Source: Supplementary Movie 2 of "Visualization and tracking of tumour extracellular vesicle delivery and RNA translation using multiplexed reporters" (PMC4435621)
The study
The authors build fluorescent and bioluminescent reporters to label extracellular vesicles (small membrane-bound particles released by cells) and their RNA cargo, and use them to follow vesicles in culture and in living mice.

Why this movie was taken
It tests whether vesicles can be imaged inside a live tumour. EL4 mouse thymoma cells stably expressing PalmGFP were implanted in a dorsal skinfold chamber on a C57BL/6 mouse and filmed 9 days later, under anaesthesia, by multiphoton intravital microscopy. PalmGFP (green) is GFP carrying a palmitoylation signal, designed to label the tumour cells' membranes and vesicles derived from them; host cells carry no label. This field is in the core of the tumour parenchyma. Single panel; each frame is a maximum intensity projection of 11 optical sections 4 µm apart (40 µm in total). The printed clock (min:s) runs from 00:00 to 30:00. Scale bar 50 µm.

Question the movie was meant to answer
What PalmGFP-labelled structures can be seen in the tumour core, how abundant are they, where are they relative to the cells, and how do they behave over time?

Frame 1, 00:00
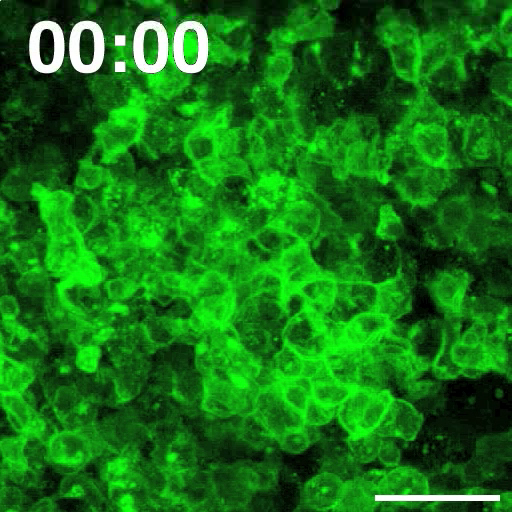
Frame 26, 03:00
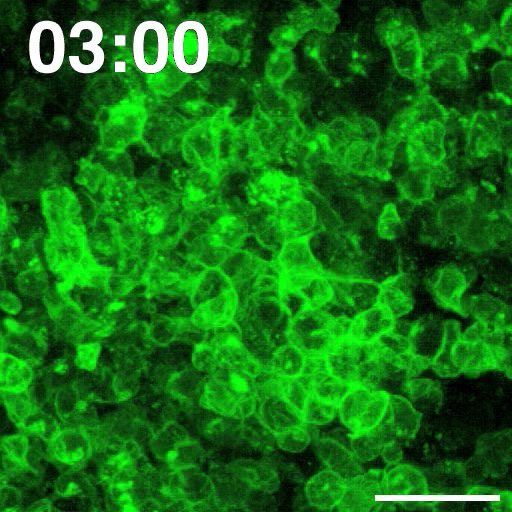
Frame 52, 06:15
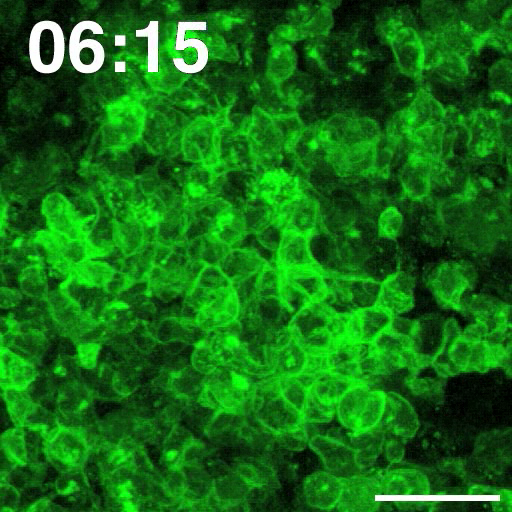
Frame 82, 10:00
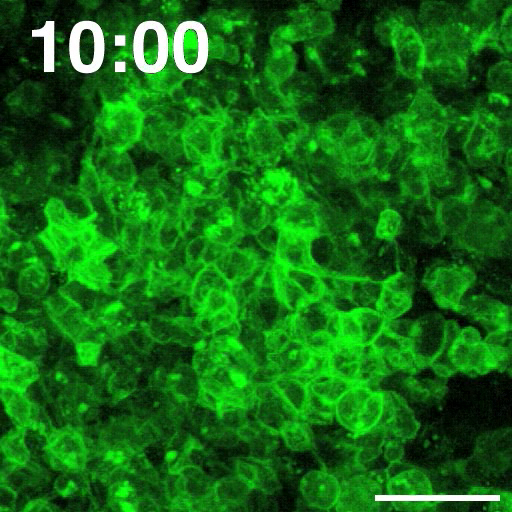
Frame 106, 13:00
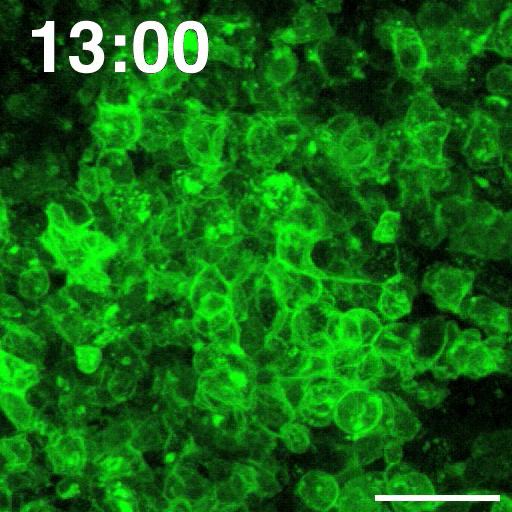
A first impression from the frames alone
Punctate cluster has two zones, dim puncta around dark rounded spaces and bright coalescing granules, with little labelled rim. The outer half shows dim puncta bordering small dark spaces (e.g. 02:30, 10:15, 17:00); the inner half has larger, brighter granules, with a dense blob at its lower end by about 15:15. Both stay within about one cell's width for 30 minutes. Most neighbouring tumour cells have a clear PalmGFP rim, whereas this region's boundary is faint. Inference: many labelled granules without a strong labelled surface fits an unlabelled, vacuolated host phagocyte holding tumour membrane better than a typical tumour cell, which would make it a site of uptake in vivo. A weakly expressing tumour cell with bright endosomes remains possible.

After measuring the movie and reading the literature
Two granule clusters, not one two-zone cell
What looked like one body with a dim half and a bright half behaves as two separate clusters of glowing granules, the bright one moving about 11 micrometres in ten minutes while the dim one stayed put; the movie cannot say whether tumour cells or scavenger cells carry them.

What cannot be tested comes first: there are no single sections and no host-cell marker, so neither depth, nor a missing membrane, nor a phagocyte can be shown.

A phagocyte that had eaten tumour membrane should carry its granules together. The first reader saw one body with a dim half of puncta round dark spaces and a bright half of coalescing granules. The granules are real and persist for 30 minutes. But the two halves do not behave as one body. At the start their centres are 22 µm apart. Over ten minutes the bright mass travels nearly 11 µm while the dim ring stays within about 1 µm. This held for 18 of 18 starting points and template sizes on the bright mass and 9 of 9 on the dim ring, and for tracking backwards. Of 355 landmarks over the field, only three moved more than 8 µm, and all three sit on the bright mass. This is one pair, one event.

The simplest reading is two cells, or a cell and debris, overlapping in a 40 µm projection. A single large cell pulling itself together is less likely but not excluded: later the halves lie 12-17 µm apart, and my search for a shared outline gave an ordinary background score, neither for nor against.

Coalescence is not seen. The dense blob is present at 0:00 and granule number stays at 9-14. Bright area shrinks, with bleaching, and saturation could hide fusion in the blob.

The faint rim is undecided. The edge score round the bright mass is high in the background range at 16 of 20 times, never above its 95% level, and below clearly rimmed cells. Around 22 minutes a faint ring encircles the bright mass alone, which would suit a dim tumour cell with internal vesicles. Movie 3 shows granule clusters both in rimmed tumour cells and without an obvious rim. The soluble-GFP movies lack them by eye, but soluble GFP does not mark membranes, so this does not separate uptake from internal vesicles.

The paper already reports that few tumour cells here hold vesicle clusters and suggests uptake by unseen immune cells. Figure 5b does not enlarge this pair. Others have shown tumour vesicle cargo in F4/80+ cells and tumour particles in lymph node macrophages. What remains is a modest correction: probably two bodies, not two zones, of unknown cell type. A myeloid marker and separate sections would settle it.

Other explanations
(1) Unlabelled host phagocyte holding tumour membrane, for at least one of the two: about 35%. For: weak rim, many granules, about 1 µm/min movement. Against: no host marker; rims are hidden by projection; tumour cells also hold granules. (2) One large vacuolated cell with two zones that contracts: about 12%. For: later closeness; a shared outline is not excluded. Against: 22 µm apart at first, with only one part moving. (3) Dying, blebbing tumour cell as the bright mass: about 15%. For: dense bright blob. Against: whole-mass movement and steady granule number over 30 min. (4) Artefact of drift, focus or tracking: under 5%. Against: 24 of 25 tiles still, forward and backward tracks agree; saturation still hides detail in the blob. Identities may differ between the two bodies, so these overlap.

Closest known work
PMC4435621 (source, opened): intracellular vesicle clusters and proposed uptake by motile unseen immune cells, nearest to this; left over is only the measured motion of this one pair. PMC4448148 (opened): tumour EV cargo reaches F4/80+ and Gr1+ cells in melanoma, with the markers missing here. PMC4358226 (opened): two-photon imaging of CX3CR1+ lymph node macrophages holding tumour particles; node, not tumour core. PMC7468413 (opened): macrophages engulfing apoptotic lymphoma cells; not live imaging in tumour. PMC6555099 (opened): review of live imaging of tumour myeloid cells, including engulfment of tumour material.

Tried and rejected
Common outline: my first comparison used a null with smaller circles and seemed to speak against one cell; with size-matched circles the score is ordinary, so I withdrew that argument. Rim-to-core ratio overlaps rimmed cells (0.63-0.92 against 0.59-1.04), so it shows neither a rim nor its lack. Edge score round the dim puncta was near the null 95th percentile at 10.25 min (10.95 against 10.76), against 'no rim', though the puncta ring itself may give it. Automatic cluster finder missed the known clusters, so its cluster counts are discarded. Duplicates, drift, bleaching and saturation were checked.

